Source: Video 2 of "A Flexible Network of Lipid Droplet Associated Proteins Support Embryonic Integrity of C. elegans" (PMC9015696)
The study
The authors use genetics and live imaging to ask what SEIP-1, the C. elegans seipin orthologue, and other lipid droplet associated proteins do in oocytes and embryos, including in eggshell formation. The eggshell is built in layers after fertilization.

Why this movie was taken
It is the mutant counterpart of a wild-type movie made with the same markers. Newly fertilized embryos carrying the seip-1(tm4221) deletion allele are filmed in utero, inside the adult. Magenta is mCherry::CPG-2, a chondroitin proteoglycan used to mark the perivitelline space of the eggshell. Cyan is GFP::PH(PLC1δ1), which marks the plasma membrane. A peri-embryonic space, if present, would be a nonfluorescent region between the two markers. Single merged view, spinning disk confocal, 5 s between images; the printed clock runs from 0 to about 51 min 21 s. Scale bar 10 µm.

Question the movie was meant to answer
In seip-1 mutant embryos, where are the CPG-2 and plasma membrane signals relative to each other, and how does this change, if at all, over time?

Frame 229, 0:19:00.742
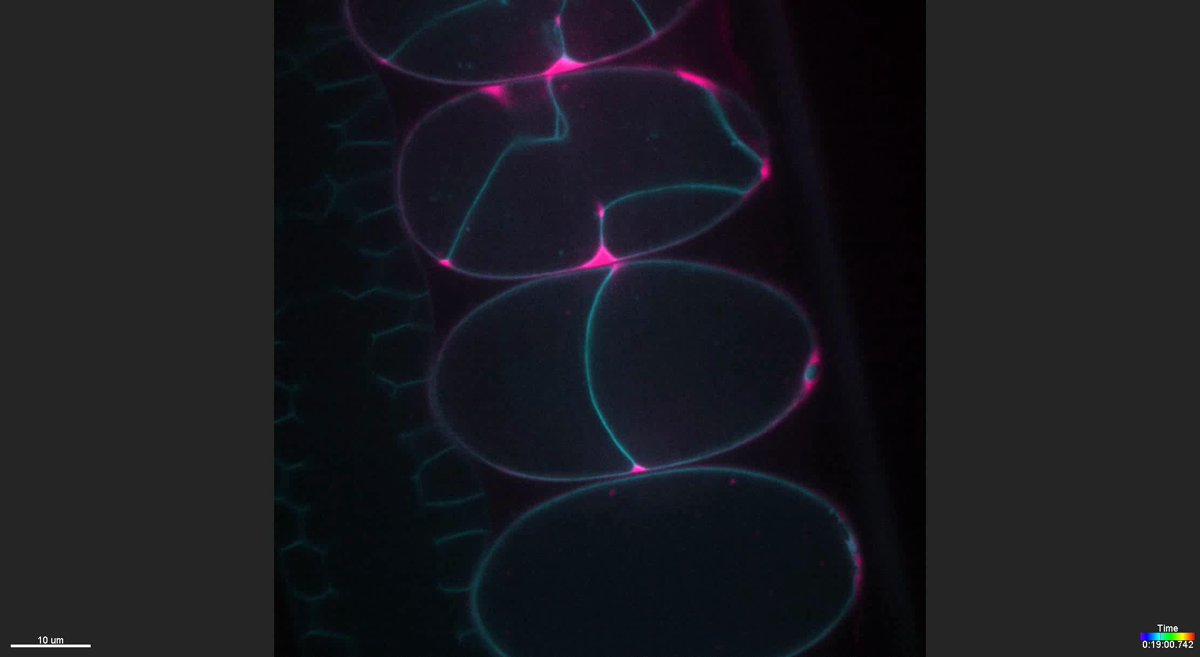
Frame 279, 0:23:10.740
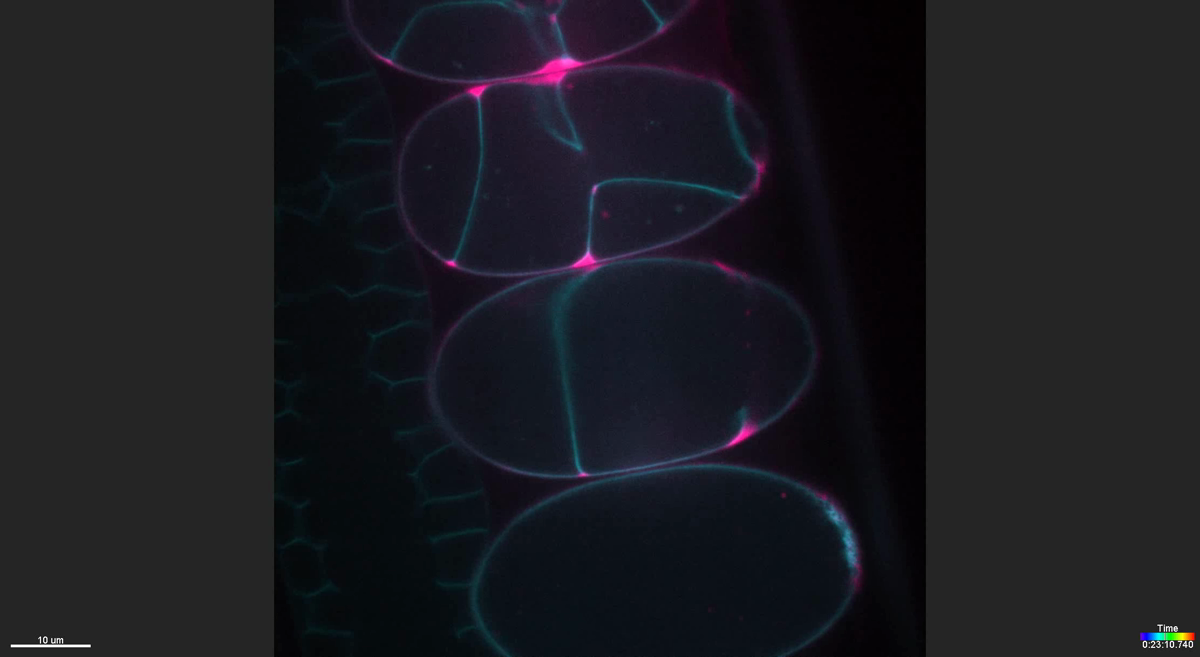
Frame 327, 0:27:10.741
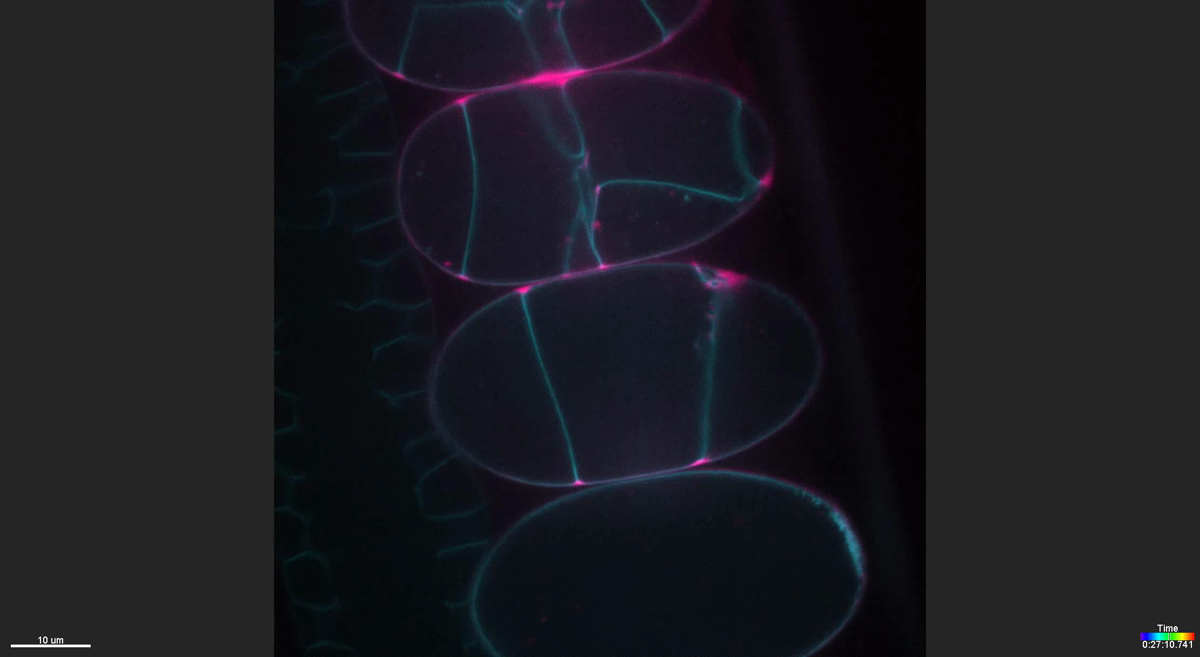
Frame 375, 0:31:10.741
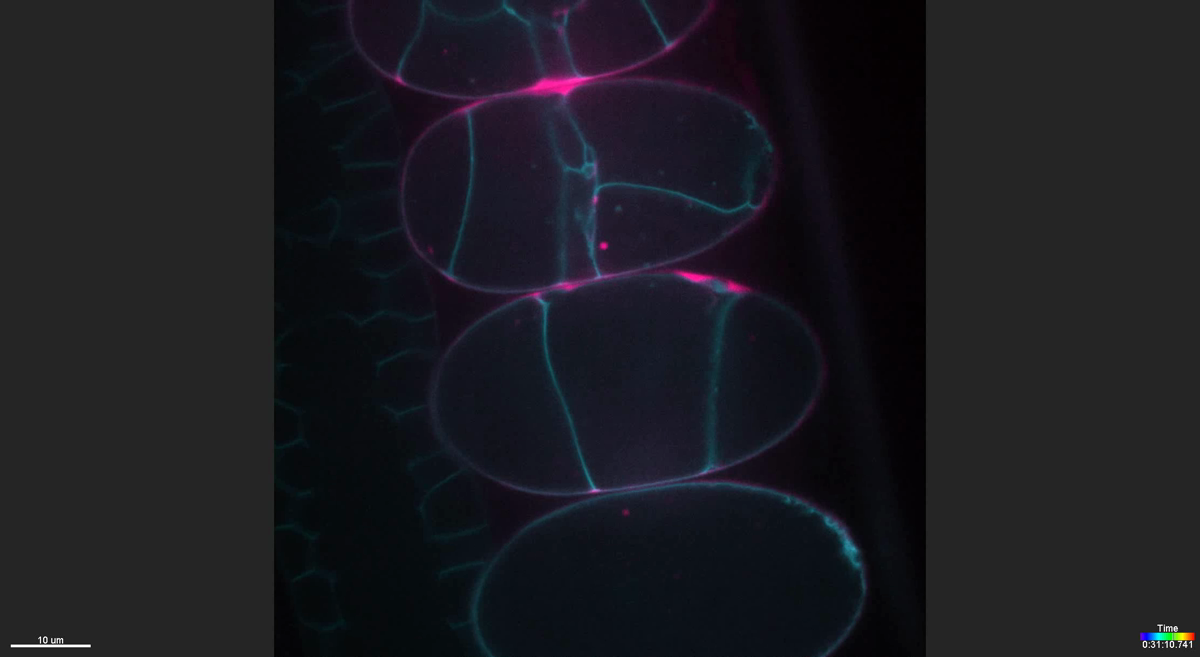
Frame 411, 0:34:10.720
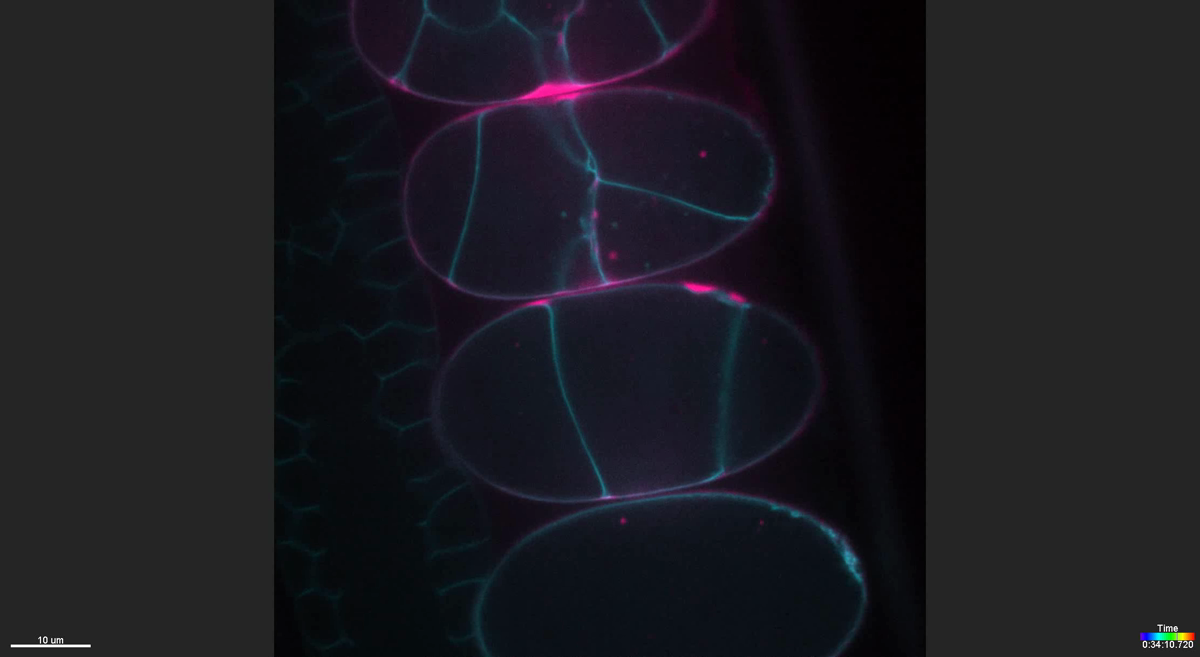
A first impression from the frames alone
A persistent membrane-rich patch travels around the one-cell embryo and compacts without dispersing. Seen: a rough GFP::PH patch forms at the outer pole by about 20-23 min, persists for roughly half an hour, slides along the surface mainly at 40-42 min, and contracts from about 22 to 8 µm. Established: wild-type zygotes show transient ruffles and cortical flow. Inference: the long-lived compact patch could be excess membrane, PIP2-rich folds, or membrane shed around polar bodies, carried by flow because it is not tethered to a barrier. It might also be raised PIP2 rather than folding, which links to seipin's lipid role.

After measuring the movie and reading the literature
Folded membrane patch swept along a mutant egg
In one seipin-mutant worm embryo, a crumpled-looking patch of surface membrane formed at one end of the single cell, stayed there for well over 15 minutes, was then swept about 30 µm along the surface in about six minutes without dispersing, and stopped near a place where an infolding furrow later appeared.

A C. elegans zygote finishes meiosis and then breaks symmetry: its cortex flows away from the future posterior, a transient pseudocleavage furrow marks the boundary, and true cleavage follows. The lowest embryo in Video S2 seems to show part of this sequence with an accidental marker riding on its surface. It is one embryo, in one plane, with no nuclear, polarity or actomyosin marker, so what follows about cause is inference.

The observation is real. From about 17 min, membrane threads point inward at the outer pole beneath a pocket of CPG-2. By 22-23 min they form a patch some 10 µm long, up to four times its local baseline. It barely moves until about 38 min, then slides, reaching about 7 µm/min, and stops by about 45 min near the cell's middle, where it persists. Satellites travel in parallel while the outline does not turn, so this is surface flow and not rotation. Compaction is milder than claimed: the 22 µm figure takes in a second patch, and occupied length falls from about 10.5 to 6.5-8.5 µm, in a zone contaminated by the neighbour.

A one-sided furrow follows at about 48.6 min, beyond the patch. It deepens at about 1.4 µm/min, against about 12 µm/min in the neighbour's first cleavage. Speed, duration and lead time resemble published polarizing flow and pseudocleavage, and no opposing flow was detected, though there was little texture to track there. Against this, nuclei were not visible, the furrow is off-centre, the CPG-2 pocket resembles the neighbour's polar-body site, and seip-1 cytokinesis is reported to be slow. Cytokinetic flow remains a serious rival.

The patch is best read as folded membrane, because its threads are visible and earlier work showed bright PH-domain structures in zygotes to be membrane shape. Nothing here supports raised PIP2, and one marker cannot exclude it.

A mutant cause is not shown. Video 1's dividing wild-type zygote has no comparable patch (at most 0.9 µm² against 17-18 µm²), but Video 3, captioned wild type, has a cap reaching 18 µm² that lasts about 90 s. So size is not unusual; early onset and persistence are what remain unmatched, in 1 of 1 mutant embryo.

The paper uses this movie only for the missing space and normal CPG-2 release. The nearest opened paper is PMC6679585. What is left as new is the plaque's long life and its movement as a unit.

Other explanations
1. Cytokinetic flow away from an anterior, polar-body pole: about 35%. For: a CPG-2 pocket at that pole, like the middle embryo's polar-body site; seip-1 cytokinesis is reported slow and often aborted (PMC11749705), which could explain the slow furrow. Against: flow ends about 4 min before the furrow; no opposing flow detected (weak); the middle embryo's cleavage had no such sweep; furrow at 29-32% of length is off-centre for a first cleavage.
2. Ordinary zygote membrane behaviour, genotype irrelevant: about 40%. For: Video 3's cap is as large. Against: that cap lasts about 90 s, not over 30 min. With 1 mutant embryo this stays open.
3. Local PIP2 enrichment linked to seipin: about 10%. No evidence for it here; not excluded.
4. Membrane or vesicles shed outside the cell: about 10%. Against: signal lies on the cytoplasmic side of the outline and moves with other surface features.
5. Rigid rotation or drift: under 5%. Rotation about the long axis could bring material into or out of plane, but would not move it 30 µm along that axis.
6. Focus or display artefact for existence: under 3%; for late intensities and compaction, a real contribution from the neighbour.

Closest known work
NEAREST, opened: PMC6679585. PH(PLCδ1)-bright structures in polarizing zygotes are filopodia and membrane topology that accumulate in the anterior and largely disappear in the maintenance phase. Same: marker, topology reading. Left as new: one plaque that appears about 20 min before the sweep, lasts over 30 min and moves as a unit, in 1 seip-1 embryo.
PMC13630317 (opened): speed, duration and furrow timing of polarizing flow, ruffles in GFP::PH. Same: kinematics. Differs: no plaque or seip-1 mutant in the passages read.
PMC11749705 (opened): GFP::PH in seip-1(tm4221), membrane close to the shell, barrier missing by EM, slow or aborted cytokinesis. Same: genotype, marker. Differs: no patch or flow in the passages read.
Abstracts only: PMC6063732 (cortex compressed within the cytokinetic ring); PMC10569601 (cortical ingressions during meiosis I); PMC1635065 (eggshell needed for polar-body extrusion and polarization).

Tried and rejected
A free ellipse fit failed late because the embryo is cut off by the frame edge; replaced by a fixed-size ellipse. Averaged images did not show pronuclei or a spindle. Integrated-signal conservation not used: late values are contaminated and some undefined. My first area comparison for Video 3 used an absolute threshold and only its duration; repeated with a matched relative threshold and the 7 µm scale bar it gave a wild-type cap as large as the mutant patch, so I lowered the mutant-specific reading. Cross-correlation speeds in a check are capped at 4 µm/min by the search range, so they give direction only; quoted speeds come from the trailing edge. Orientation by analogy with the middle embryo was not relied on.

